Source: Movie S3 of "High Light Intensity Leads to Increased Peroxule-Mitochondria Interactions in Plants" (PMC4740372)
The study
The authors image peroxisomes and mitochondria together in living Arabidopsis thaliana seedlings, and ask how the organelles behave after a few minutes of high light (about 850 µmol m−2 s−1), which stresses cells. Peroxules are thin protrusions that peroxisomes can form.

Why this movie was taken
It is part of the two-organelle imaging in plants carrying mitoGFP (mitochondria) and YFP-PTS1 (peroxisomes). Three stacked panels show the same field: GB (apparently green and blue channels), RB (apparently red and blue) and Merged. Blue is chlorophyll in chloroplasts. YFP is picked up in both green and red channels, so peroxisomes look yellow to orange in Merged; mitochondria look green. The caption points out one peroxisome at a chloroplast and an independent one at top left. It does not state the genotype (wild type or the cell-wall mutant any1), tissue or light dose; treatment was typically 4 min of high light before imaging. Confocal time-lapse, nearly 5.5 min in total; no clock. Scale bar 5 µm.

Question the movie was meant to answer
How do the shapes and positions of peroxisomes and mitochondria change over time, and what spatial relation, if any, do they have to each other?

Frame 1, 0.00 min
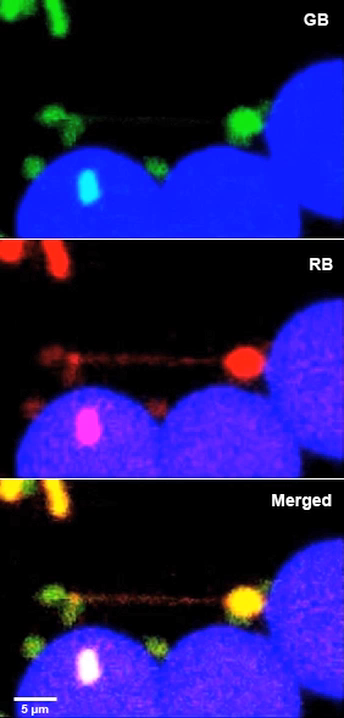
The photorespiratory partners of a green plant cell lie close together here: chloroplasts, peroxisomes and mitochondria. In photorespiration, glycolate from chloroplasts is oxidised in peroxisomes, producing H2O2 that catalase breaks down, and mitochondria convert the resulting glycine to serine. High light raises this flux and oxidative load. In other work, reactive oxygen induces peroxules, and the ER and actin-myosin streaming influence organelle shape and motion. The experiment asks whether peroxisomes and mitochondria change shape and place together.

One peroxisome, against the chloroplast on the right, has already extended a very thin peroxule. YFP-PTS1, a matrix reporter, fills it faintly along roughly a chloroplast diameter, so its lumen is probably continuous with the body. Its far end, slightly brighter, lies at a pair of mitochondria marked by mitoGFP; one frame cannot tell contact from overlap. Other small, rounded mitochondria sit at chloroplast edges, one in the cleft between two chloroplasts and a dim one beside the peroxule-bearing peroxisome. Another peroxisome lies over the left chloroplast, and independent ones, one rod-shaped, lie at top left without visible peroxules. The extended state fits a light-stress response, but without an earlier frame, the cause and time of extension remain unknown.

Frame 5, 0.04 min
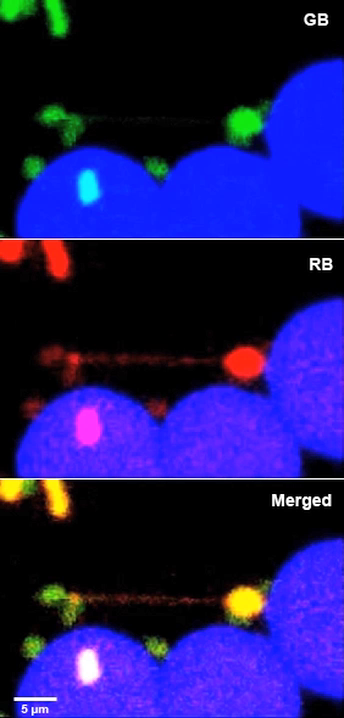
The peroxisomes and mitochondria show no resolvable change over these two to three seconds. The peroxisome at the right-hand chloroplast keeps its faint YFP-PTS1-filled peroxule at the same length and line, ending at the same pair of mitochondria, and the other mitochondria stay at the chloroplast edges.

This stillness says little about the biology, because even the grainy detail in the peroxule and chloroplasts repeats, so these frames are probably one confocal scan held on screen rather than fresh samples. They therefore cannot show that the peroxule is stable, that it is anchored at its tip, or that streaming has stopped. In other plant cells, peroxules can extend and retract within seconds, so a new scan is needed to test whether the tip and the mitochondrial pair stay together or merely overlapped at one moment.

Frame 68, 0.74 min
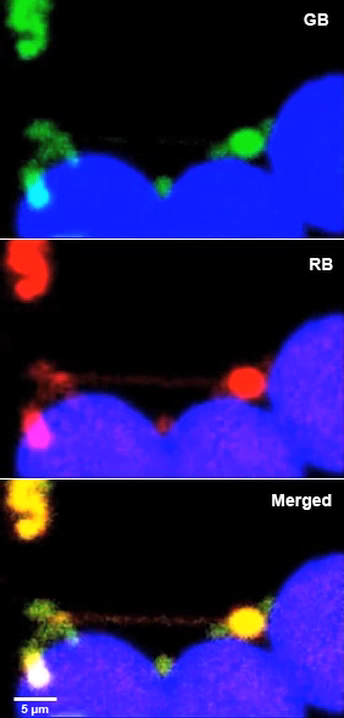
The peroxisome at the right-hand chloroplast keeps its peroxule for at least 40 seconds and lengthens it, with the mitochondria at its tip moving outward too. The tip-to-body distance grows by nearly a fifth until about 0.65 min and gives back a third of that by 0.74 min, while the body and the chloroplasts hardly move sideways. The YFP-PTS1-brighter tip and the mitochondria follow each other scan by scan, so general drift cannot explain this motion. It weakens the idea of chance overlap and suggests a physical link, perhaps a tether or shared ER or actin tracks. Body and peroxule also sink toward the two lower chloroplasts, about twice as far as those chloroplasts move. A third mitochondrion now crowds near the tip, while others remain beside the body and in the chloroplast cleft.

Other peroxisomes are far more mobile: the one over the left chloroplast and the rod at top left are gone within seconds, and others come and go at that chloroplast's edge, so streaming or movement through focus continues around the held pair. The remaining independent peroxisome, with a mitochondrion alongside, is S-like in the last scan, by elongation or because a passing peroxisome abuts it. The peroxule fades near 0.6 min as the body dims too, then recovers, so focus, not breakage or bleaching, explains the gap.

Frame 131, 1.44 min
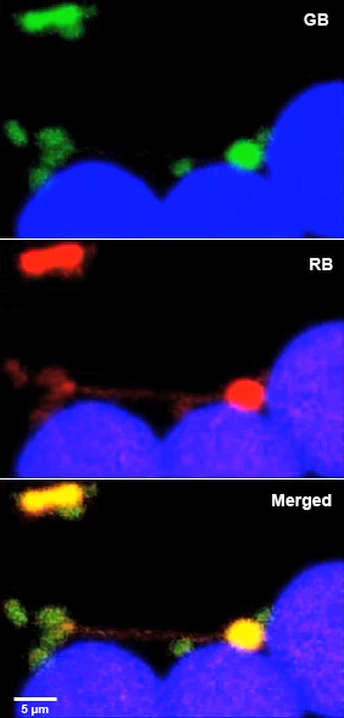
The peroxisome at the right-hand chloroplast holds its peroxule for another 40 seconds, but the peroxule is not a rigid strand. While the body barely moves sideways, the YFP-PTS1-bright tip shifts toward it until about 0.97 min, out again by 1.21 min, then partly back, so the peroxule shortens and lengthens by a tenth to a seventh. The mitochondria at the tip travel with it each time and regroup around it, and another mitochondrion meets the cluster and then separates. The chloroplasts do not share this sideways motion, so the repeated swings strengthen the case for a link. The continued sinking of body and peroxule is weaker evidence, since roughly half of it is shared with the chloroplasts. Whether the tip pulls the mitochondria, the reverse, or ER or actin moves both remains open.

Other contacts are looser: a mitochondrion leaves the peroxisome body for the cleft, whose earlier occupant has disappeared. The independent peroxisome keeps its curved form only for seconds: it closes into a loop, compacts, and from about 1.2 min appears as a dumbbell with mitochondria at one end, perhaps constricted or two abutting bodies. A similar one passes briefly.

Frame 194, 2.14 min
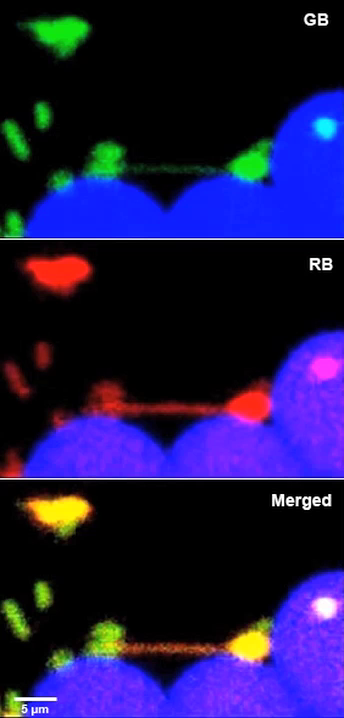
The peroxisome at the right-hand chloroplast is now retracting its peroxule, bringing the mitochondria at its tip along. The tip-to-body distance falls by about a fifth, mostly from 1.55 to 2.01 min, then nearly holds. The body hardly moves, so shortening comes from the distal end, and the mitochondrial cluster ends on top of the left chloroplast. This shift is one-way and takes the tip closer to the body than any earlier swing, so it is the best evidence yet for a link, though ER or actin could move both partners. The peroxule straightens and the body tapers toward it, as if under tension or taking back membrane. Its YFP-PTS1 signal brightens about twofold, while mitochondria and chloroplasts brighten by less than half. Better focus therefore explains only part, and the rest fits matrix packed into a shorter or wider tube.

The mitochondrion in the chloroplast cleft moves the opposite way, beside the peroxule to the tip cluster, where it probably joins, suggesting a shared track. Rod-shaped mitochondria enter freely. The dumbbell peroxisome becomes triangular without separating, so no division has occurred; its mitochondrion stays alongside.

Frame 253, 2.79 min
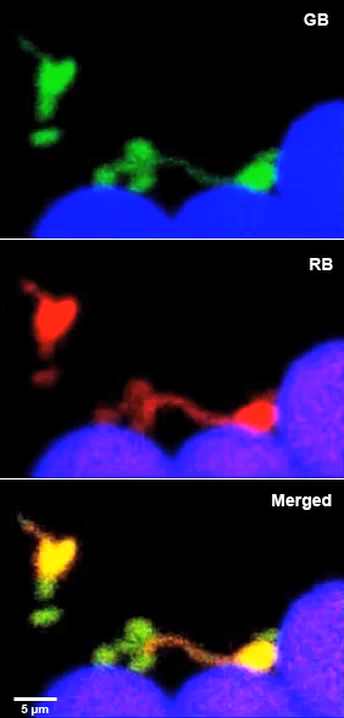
The mitochondria and the peroxule tip now move together toward the peroxisome body faster than the peroxule shortens. The tip distance roughly holds until about 2.57 min, then falls by about a fifth by 2.79 min while the body only drifts with the chloroplasts. The peroxule stays straight until the end, then bends into a slack S. A slack thread is unlikely to be pulling its cargo, so the tension I suggested earlier does not explain this last step. More likely the mitochondria, or ER or actin tracks beneath both partners, carry the tip, although the peroxule could also be following a curved track. The cluster, which gains the neighbouring mitochondrion, resolves into about four.

The independent peroxisome has drawn out its own YFP-PTS1-filled peroxule, about a fifth of a chloroplast diameter long. Its pointed corner stays nearly fixed while the body moves a little over a quarter of a chloroplast diameter toward the chloroplasts, mostly after 2.57 min, with its mitochondrion on the leading side. The trailing tip is therefore probably anchored, and body movement stretches the peroxule. Just ahead, almost touching that mitochondrion, lies one of the two free rod-shaped mitochondria, so the body has come up to a second mitochondrion.

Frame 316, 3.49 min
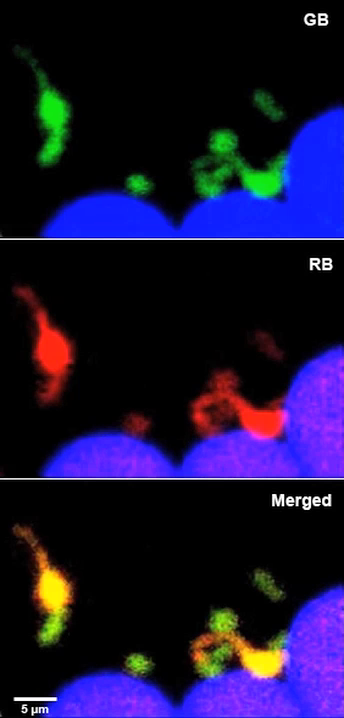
The peroxisome at the right-hand chloroplast rapidly loses over a third of its peroxule's reach, as the mitochondria near the tip travel toward the body. They move in two steps, from 2.90 to 3.14 min and again by 3.36 min, then stop. The body mainly drifts, and its distance to the uppermost mitochondrion falls further, by nearly two-thirds. The peroxule first kinks beneath that mitochondrion, then its distal end hooks around the group. Measured along its curve, the thread shortens only by about a quarter to a third; its thicker, brighter YFP-PTS1 signal fits matrix and membrane packing into less length. The curling supports carriage on ER or actin over a pull from the body, though neither is labelled.

The link is selective: one mitochondrion detaches and lags behind over the left chloroplast.

The independent peroxisome roughly doubles its peroxule, to over a third of a chloroplast diameter, mostly by 2.90 min, as its body moves from the nearly fixed tip and rounds into a spindle. Its leading end runs into the free mitochondrion that lay ahead, so two mitochondria now touch there end to end. The newcomer partly separates, then abuts again, so this contact is looser.

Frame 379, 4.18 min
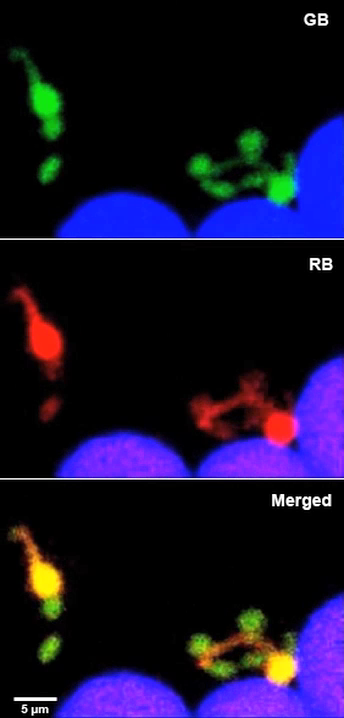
The peroxisome at the right-hand chloroplast has stopped retracting and lengthens its peroxule again. The hook opens gradually, mostly by 3.9 min, and the tip-to-body distance grows by about a fifth. The tip hardly moves sideways while the body moves away together with the chloroplasts, so the peroxule is drawn out from the body end, as if its tip were held. The thread still bends beneath the uppermost mitochondrion, which moves along with the body while the tip stays behind, so different stretches probably follow separate partners or ER or actin tracks. One mitochondrion now sits at the tip, one at the bend, and two spaced out below. The tip one appears in the same scan as the detached mitochondrion vanishes from over the left chloroplast, so that one probably rejoined. The body rounds up after 3.83 min, perhaps as membrane and matrix enter the thread, though rotation or focus could contribute.

The independent peroxisome reverses: its body moves steadily back toward the nearly fixed tip, shortening the peroxule by about a fifth. Its two touching mitochondria part by about 4.0 min, one still abutting the body, the other left behind. Because two separate mitochondria had come together here, this is most simply the end of a contact of about a minute, not a division.

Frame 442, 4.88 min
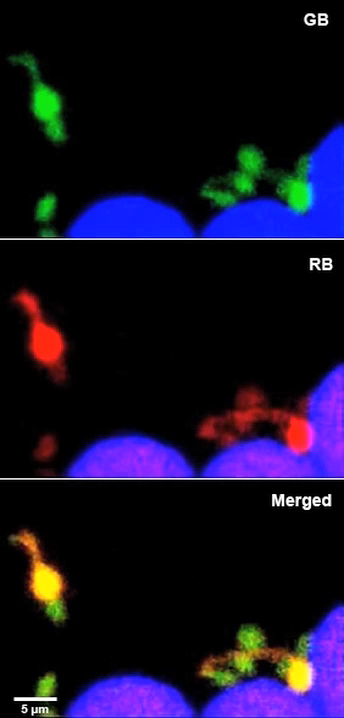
The peroxisome at the right-hand chloroplast keeps lengthening its peroxule from the body end. The tip barely moves after 4.29 min while the body shifts away, much of the way with that chloroplast, and flattens along its edge. The tip-to-body distance grows by about another sixth, to roughly two-thirds of a chloroplast diameter. This suggests an anchored tip and a body held by, or pressed against, the chloroplast, as in the independent peroxisome's earlier extension. The bend opens into a shallow arc, fitting slack being drawn out.

The mitochondrion at the tip leaves it by 4.42 min, and one appears along the peroxule just below the bend, perhaps the same one moving inward. The tip keeps its place, so that mitochondrion is not its sole anchor; ER, actin or the mitochondrion still beside it could hold it.

The independent peroxisome keeps its peroxule and abutting mitochondrion, while the separated mitochondrion turns and moves away, mainly after 4.42 min.

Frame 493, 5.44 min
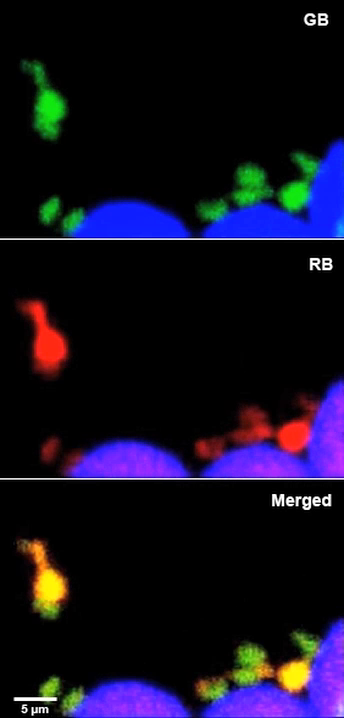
The peroxisome at the right-hand chloroplast stops extending and changes its peroxule's path instead. The body, flattened until about 5.07 min, rounds up and eases off the chloroplast edge, so the earlier flattening was reversible. The arc sinks into a straighter line along the lower chloroplast by 5.26 min, while the tip keeps its distance from the body, about two-thirds of a chloroplast diameter, and moves toward the cleft by more than the drift. The mitochondria descend with the thread: a pair nears the body, and another ends at the tip. This continued company fits shared ER or actin tracks. Between them the YFP-PTS1 thread fades to a gap, probably through focus or thinning; breakage is not shown, and mitochondria also appear in this channel. A mitochondrion above the body becomes clearly separate.

The independent peroxisome keeps its peroxule, and its abutting mitochondrion tucks beneath the rounder body.

Peroxules therefore persist for minutes while changing shape, with mitochondria associating selectively and exchangeably. Without an unstressed comparison, the role of light remains untested here.

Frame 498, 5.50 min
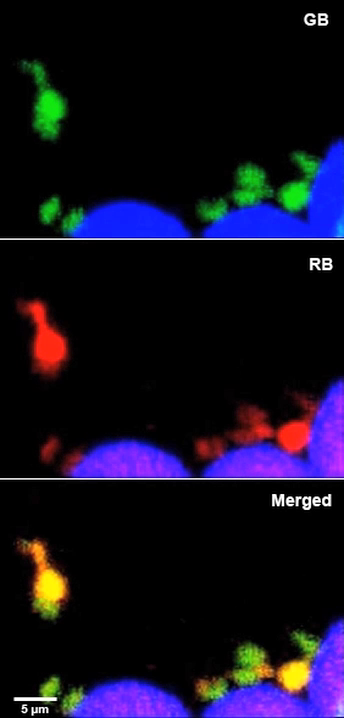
The peroxisomes and mitochondria show no resolvable change over these last three to four seconds. The peroxisome at the right-hand chloroplast keeps its rounded body, with the same mitochondria along the line of its peroxule, and the independent peroxisome keeps its peroxule with one mitochondrion tucked beneath it.

Fine detail within the organelles largely repeats, so this is probably the final confocal scan held on screen. It therefore adds no evidence that the peroxules have become stable or that the mitochondria are anchored. The faint YFP-PTS1 gap in the right-hand peroxule also stays unresolved: without a fresh scan or another focal plane, a thin, continuous lumen cannot be told from a break. The case for a link still rests on the earlier joint movements, and whether membrane contact or shared ER or actin tracks provide it remains open.

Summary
Peroxisomes and mitochondria cooperate in photorespiration, which also depends on chloroplasts. Here a peroxisome beside the right-hand chloroplast already has a peroxule slightly longer than a chloroplast diameter at 0.00 min, with mitochondria at its tip. The YFP-PTS1 signal along the thread suggests a lumen continuous with the body. Lengths are given relative to chloroplasts because the drawn bar would make these about 17 µm wide, against typical values of about 3.5–7 µm in four other movies of the study.

The peroxule swings out and in until about 1.5 min, by up to a fifth. It then shortens as the tip and several mitochondria approach the body, to about three-quarters of a chloroplast diameter at 2.79 min. It bends and hooks around them, reaching half a diameter by 3.49 min. It then uncurls and lengthens to about two-thirds by 4.88 min, as the body moves away from a nearly still tip.

Near the independent peroxisome, a rod-shaped one leaves within seconds. The independent one is briefly curved, then a dumbbell (from about 1.2 min), then a triangle. Its body moves away from a nearly fixed tip, drawing out a peroxule from about 2.5 min that persists to the end. Individual mitochondria join or leave both peroxisomes. Probably ER or actin carries or anchors these parts, but neither is labelled.

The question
The movie answers this partly. Peroxisomes change shape over seconds to minutes, extending, bending and shortening peroxules, while mitochondria mostly stay round or short and change position. Their spatial relation is selective and exchangeable: mitochondria travel with the peroxule tip (0.00–2.79 min), gather along the thread (3.49–5.44 min), and sit beside the independent body, while others leave or pass freely.

Until about 1.8 min the tip and its mitochondria move in and out together while the chloroplasts do not, which argues against chance overlap. It does not distinguish membrane contact from shared tracks, because a single optical plane and YFP detected in both channels limit resolution. In other work, 83 of 100 organelle clusters at chloroplasts in unstressed cells lasted under 10 seconds, and high light lengthened them (PMC8990311). The study's low-light movie shows round peroxisomes without evident peroxules and many elongated mitochondria. The present cell fits a stress response, but one field, an unstated genotype and no matched control leave light's role untested.

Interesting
1. Peroxules can lengthen by body movement from a held tip (independent peroxisome, about 2.5–2.9 min; right-hand one, 3.6–4.9 min). A review describes peroxisomes as immobile while making peroxules (PMC7333514); here the body moves. This could mean tip anchoring to ER or another organelle. Fairly sure of the motion, unsure of the anchor. Test: image ER and actin markers in three dimensions, and use optical tweezers to displace bodies.

2. The right-hand peroxule goes slack or curls as its mitochondria approach the body (2.79–3.49 min). Mitochondria or shared tracks may carry the tip, rather than the body pulling it. Moderately sure; focus changes could hide parts of the path. Test: faster volumetric imaging, with latrunculin or myosin mutants, and a membrane-contact reporter.

3. The independent peroxisome meets a free mitochondrion at about 2.85 min, touches it on and off, and parts from it by about 4.0 min, while its first mitochondrion stays. This could mean that some contacts are tethered and others are encounters during streaming. Fairly sure of the meeting and parting, unsure of any tether. Test: measure contact times for many pairs in low and high light, with a membrane-contact reporter.

